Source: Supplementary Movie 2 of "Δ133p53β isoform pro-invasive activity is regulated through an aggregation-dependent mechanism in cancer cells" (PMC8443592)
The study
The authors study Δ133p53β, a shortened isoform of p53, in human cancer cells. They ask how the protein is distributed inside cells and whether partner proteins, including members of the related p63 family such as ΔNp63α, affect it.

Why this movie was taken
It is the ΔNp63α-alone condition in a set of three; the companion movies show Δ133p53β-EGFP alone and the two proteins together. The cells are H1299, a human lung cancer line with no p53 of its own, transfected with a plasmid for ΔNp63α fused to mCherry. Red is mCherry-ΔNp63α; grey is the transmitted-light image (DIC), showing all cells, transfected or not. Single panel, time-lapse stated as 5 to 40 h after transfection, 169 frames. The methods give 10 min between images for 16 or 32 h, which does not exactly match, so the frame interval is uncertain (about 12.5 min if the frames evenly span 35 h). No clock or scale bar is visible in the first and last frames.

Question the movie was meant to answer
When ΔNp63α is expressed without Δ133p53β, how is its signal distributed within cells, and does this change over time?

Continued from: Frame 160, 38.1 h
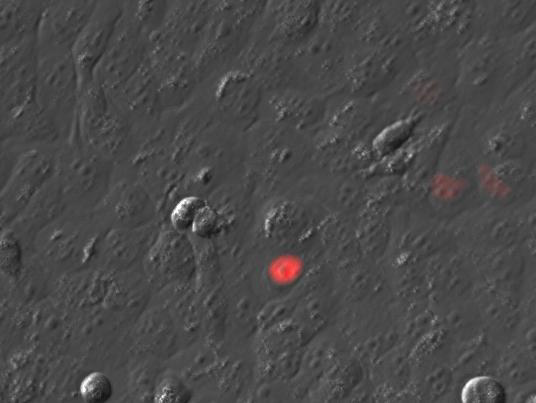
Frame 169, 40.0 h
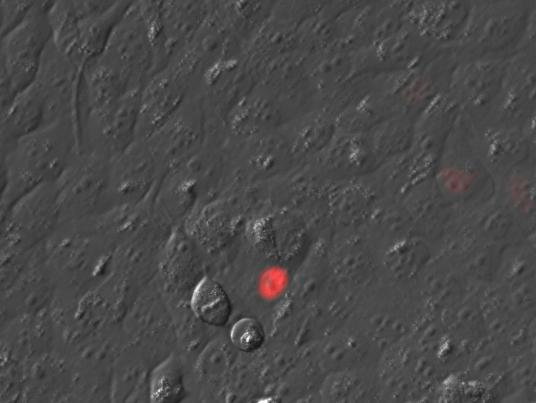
The expressing cells end as they began, with mCherry-ΔNp63α confined to nuclei and no visible cytoplasmic halo or cytoplasmic clusters. The strongest nucleus stays bright around its dark, probably nucleolar spot. The upper one is barely detectable, and the kidney-shaped and lower nuclei fade further. As those two move apart, a curved border around the lower one shows directly that they are in separate cells. Without Δ133p53β, then, the protein's amount changes greatly but its compartment does not. The strongest and lower expressers are sisters from the division at 19.8 h and have not divided again in 20 h; the two older expressers have not visibly divided since becoming detectable.

Dark neighbours still cycle. Both recent daughter pairs flatten by about 39.2 h, while the large round cell at the field edge splits by 39.2 h and its blebbing daughters then spread. An elongated cell withdraws its process from 39.4 h, becomes a teardrop by 39.6 h and has a metaphase plate across its long axis by 39.8 to 40.0 h.

A small sphere with clumped contents and no plate shifts position between frames, and two such spheres are present at 39.4 h, so neither can be tied with confidence to the long-rounded refractile cell. Their free movement fits lost adhesion, perhaps with dying.

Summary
H1299 cells transfected with ΔNp63α import the protein into the nucleus and keep it there, while the mostly dark population around them divides and fills the open space. Nothing is detectable at 5 h. The first convincing expresser appears at 17.5 to 18.1 h and a second is strong by 21.2 h. A third cell with only a trace divides at 19.8 h; both daughters lose detectable signal as they flatten, then build it up again from about 22.5 to 24 h and become the other two lasting expressers. mCherry-ΔNp63α is nuclear from first detection, probably because import and retention keep pace with synthesis. The nuclei turn, bend, become notched and recover, and one is pinched at about 34.4 h, all without visible leakage. The two older expressers peak at about 24 to 25 h and then decline steadily, halving roughly every 4 h between 28 and 38 h. One sister becomes the strongest at about 28.2 h and plateaus from about 33 h, near the display ceiling; the other peaks near 32 h at well under half that level and then fades. Dark neighbours repeatedly round, align chromosomes, split and respread, mostly within one to two hours, but at least four rounded or cleaving cells end up as apparently one cell (15 to 17 h and 24 to 27.5 h), suggesting failed cytokinesis or mitotic slippage. Times are approximate because the frame interval is uncertain.

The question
Without Δ133p53β, mCherry-ΔNp63α concentrates in the nucleus, uneven and excluded from small, probably nucleolar spots. Its amount changes, but its compartment does not: no cytoplasmic halo or cytoplasmic clusters appear in any of the four lasting expressers. Around the strongest nucleus the perinuclear signal is indistinguishable from background, whereas a halo of about 5% of nuclear signal is measurable around a bright cell in the co-expression companion. The frames at 22.3, 27.5, 32.7 and 40.0 h show this; 5.0 h is the signal-free start. The movie answers clearly for the dominant distribution and its stability, but only partly for generality. Few cells express, two of them are sisters, no nuclear dye marks the envelope, and weak cytoplasmic protein could be missed. This condition alone cannot show whether ΔNp63α affects Δ133p53β; that needs the companion movies.

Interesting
1. One low-expressing mother gives two daughters that load very different amounts of ΔNp63α, and the signal returns about three hours after division. In HeLa and U2OS cells, plasmid expression starts 2 to 5 h after chromosome segregation, as plasmid is enclosed by the reforming envelope [PMC8776997], so this division may have let in more plasmid, unequally shared. The lineage is well supported, the cause a guess. Image tagged plasmid through mitosis with the protein reporter. None of the four expressers divides again, for 20 h or more, but that may be no longer than a normal cycle; mCherry-only controls with a FUCCI reporter would test slowing.

2. Three nuclei fade while one stays bright, and the older expressers fade first. Protein degradation, declining plasmid expression or defocus could each contribute; uniform bleaching alone fits poorly. The divergence is clear, its cause uncertain. Compare z-stacks with a co-expressed stable nuclear marker, then block synthesis with cycloheximide, with or without proteasome inhibition.

3. Some dark cells align chromosomes before fully rounding, and daughters respread along the mother's long axis (33 to 35 h); the teardrop cell at 40.0 h has its plate across that axis. Retained adhesions may orient division and guide respreading, as retraction fibres do in other cells [PMC7614879]. I am moderately sure of the pattern, less of the mechanism. Image integrin and tubulin, and cut retraction fibres with a laser or use micropatterns.

